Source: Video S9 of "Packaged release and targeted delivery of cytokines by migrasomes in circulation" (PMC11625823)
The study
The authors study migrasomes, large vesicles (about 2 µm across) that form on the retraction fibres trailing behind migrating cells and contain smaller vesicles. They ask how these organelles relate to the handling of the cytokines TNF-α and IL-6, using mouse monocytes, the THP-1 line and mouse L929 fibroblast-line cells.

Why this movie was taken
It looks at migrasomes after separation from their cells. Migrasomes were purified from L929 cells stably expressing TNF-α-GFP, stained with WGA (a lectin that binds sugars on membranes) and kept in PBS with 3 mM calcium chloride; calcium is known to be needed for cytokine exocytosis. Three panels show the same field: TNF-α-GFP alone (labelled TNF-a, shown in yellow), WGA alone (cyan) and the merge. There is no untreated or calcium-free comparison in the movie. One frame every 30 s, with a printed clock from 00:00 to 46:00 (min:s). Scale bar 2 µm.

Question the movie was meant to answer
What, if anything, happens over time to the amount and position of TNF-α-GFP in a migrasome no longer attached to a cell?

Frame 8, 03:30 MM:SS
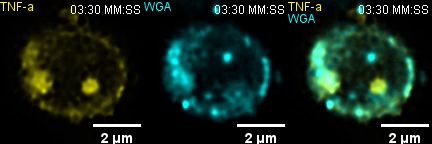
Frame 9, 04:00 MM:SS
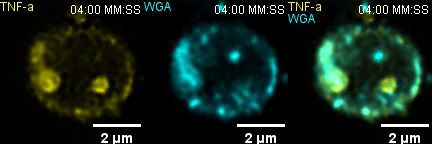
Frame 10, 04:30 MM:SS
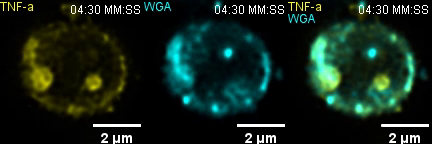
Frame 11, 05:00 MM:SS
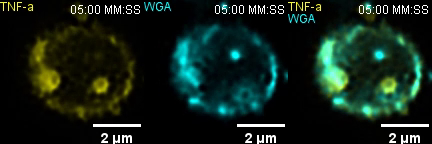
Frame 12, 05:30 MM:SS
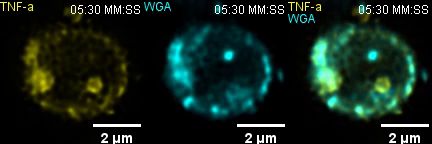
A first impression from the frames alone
The vesicle steps first, then loses TNF-α while still a ring. Seen: the vesicle shifts about 0.4 µm between 02:30 and 03:00 at unchanged TNF-α. It starts dimming only at 03:30, is near half by 05:30-06:30 while still a sharp ring, and gives way to haze by about 09:30. The WGA-rich band keeps nearly all its TNF-α over this time, so uniform bleaching does not explain it. Known: full fusion with a large membrane usually takes the vesicle outline away quickly. Inference: dimming over minutes with the outline kept suggests a narrow or intermittent connection, cleavage or degradation inside the vesicle, or GFP quenching, possibly started by a new contact with the mesh. A gradual rise out of the plane is the main alternative.

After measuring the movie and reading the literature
A TNF-carrying vesicle jumps, then slowly fades
In the one isolated migrasome filmed, one small vesicle carrying the inflammatory protein TNF jumped sideways within 30 seconds at full brightness and then faded over several minutes, still a recognisable ring for the first part, but the movie cannot tell slow release from sinking out of the imaged slice.

This rests on one vesicle in one migrasome, filmed in one plane, with no calcium-free arm and no z-stack; the cause therefore stays untested.

Migrasomes are large vesicles left behind by migrating cells. This one, isolated in calcium buffer, holds a small ring-shaped body carrying TNF-α-GFP. The first reader said it moves first and fades afterwards with its outline kept. That sequence is there. The vesicle is steady until 02:30, jumps 9.6 px by 03:00, creeps for two more frames and then settles. Its GFP is unchanged at the first frame after the jump. Dimming starts at 2.75 min (2.5-3.0) and follows a time constant of 4.9 min. At 05:00-06:30 the ring is still clear with no smaller radius, although it looks filled in frame 8 and again from frame 15, and is gone by 09:00-10:30. Uniform bleaching fails: the upper membrane band keeps 96% while the vesicle keeps about 27%. But the reader's control holds only there; the large left TNF body and the right rim lose 26% and 16%.

Slow or incomplete fusion after contact with the WGA mesh is my leading reading, at about 45%. The ring does not lose its dip by half intensity, as a simple defocus model predicts it should, and four stretches of the outline stay constant through frame 14, so the focus did not step. Several measurements go the other way. TNF in the neighbouring mesh does not rise once the vesicle's blur is excluded. WGA at the final site rises mainly after the ring has gone. No flash marks an opening. The top edge fades from early on and the right rim later, so the migrasome slowly reshapes or drifts.

A second event matters. Another interior WGA punctum nearly vanishes right after the jump. The contents were moving, so a gradual descent of the vesicle out of the section is almost as likely, at about 40%. The lasting haze fits either.

The paper calls this progressive fusion, and Fig. S5a prints the dim ring and the haze. Order and kinetics are not described in what I read. Bulk blots show calcium-dependent release. Slow release with the vesicle kept is known from neuronal kiss-and-run and lung lamellar bodies, so at best this is a new setting for known behaviour. Movie and figure scale bars differ about twofold, so micrometres are provisional.

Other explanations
1. Gradual sinking out of the optical section (about 40%). For: another interior object, the lower WGA punctum, shifts about 5 px and almost vanishes within 1.5 min after the jump, so contents were moving; in the shell model 0.3-0.5 µm of defocus gives similar dimming, with ring radius kept for some settings; a haze stays at the site for about 30 min; the study's Nikon images were deconvolved, which can sharpen a ring. Against: ring dip not lost by 06:30; most of the outline unchanged through f14.
2. Cleavage, degradation or quenching in a closed vesicle (about 10%). For: TACE is on migrasomes and cleaves TNF. Against: does not explain onset at the jump. Carriers in the related study are acidic, so opening to neutral buffer should brighten a lumenal GFP (established knowledge); no flash is seen. This last point also counts against simple fusion, unless the flash was missed at 30 s or the tag faces the cytosol; the tag end was not found in the text.
3. Bleaching alone (under 5%): flat before the jump, and the band keeps 96%. It may contribute to the slow loss elsewhere.

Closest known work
Nearest: PMC11625823 (opened), same movie: already reports progressive fusion and prints the dim ring; left as new are only the order (jump, then dimming), the time constant and the parallel loss of a WGA punctum. PMC11291916 (opened, passages): SNARE- and calcium-dependent fusion in L929 migrasomes, VAMP2 moving from puncta to the membrane; no single-vesicle dimming kinetics found in the passages read. PMC11977381 (opened, passages): commentary repeating progressive fusion. PMC4217495 (opened, passages): persistent kiss-and-run in neurons, receptors leaving slowly (over 4 s) from a vesicle that stays; faster, with tags that report pore opening. PMC2882333 (opened, passages): lung lamellar bodies with slowly expanding pores, release delayed minutes to hours; larger vesicles, insoluble cargo.

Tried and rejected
Clipping hiding early loss: few clipped pixels. Jitter as the jump: survives registration. Uniform bleaching: regions differ. TNF gain in mesh: first region rose 34 to 45 but overlapped the blur; the clean region fell 42 to 35, so the gain was dropped. My earlier wording that the WGA punctum fades in the very frames of the jump was corrected: its largest drop is one interval later. My earlier use of rising WGA at the site as support was withdrawn. The automatic track of the lower punctum from f11 locked on another spot and was not used. In a check the per-block ring means for f1-14 failed (empty centre bins in f6, f10, f11), so the ring numbers come from checks. The spot just outside the migrasome varies 0.86-1.51 and is too close to the panel edge to gauge focus. The shell model is crude, without deconvolution.

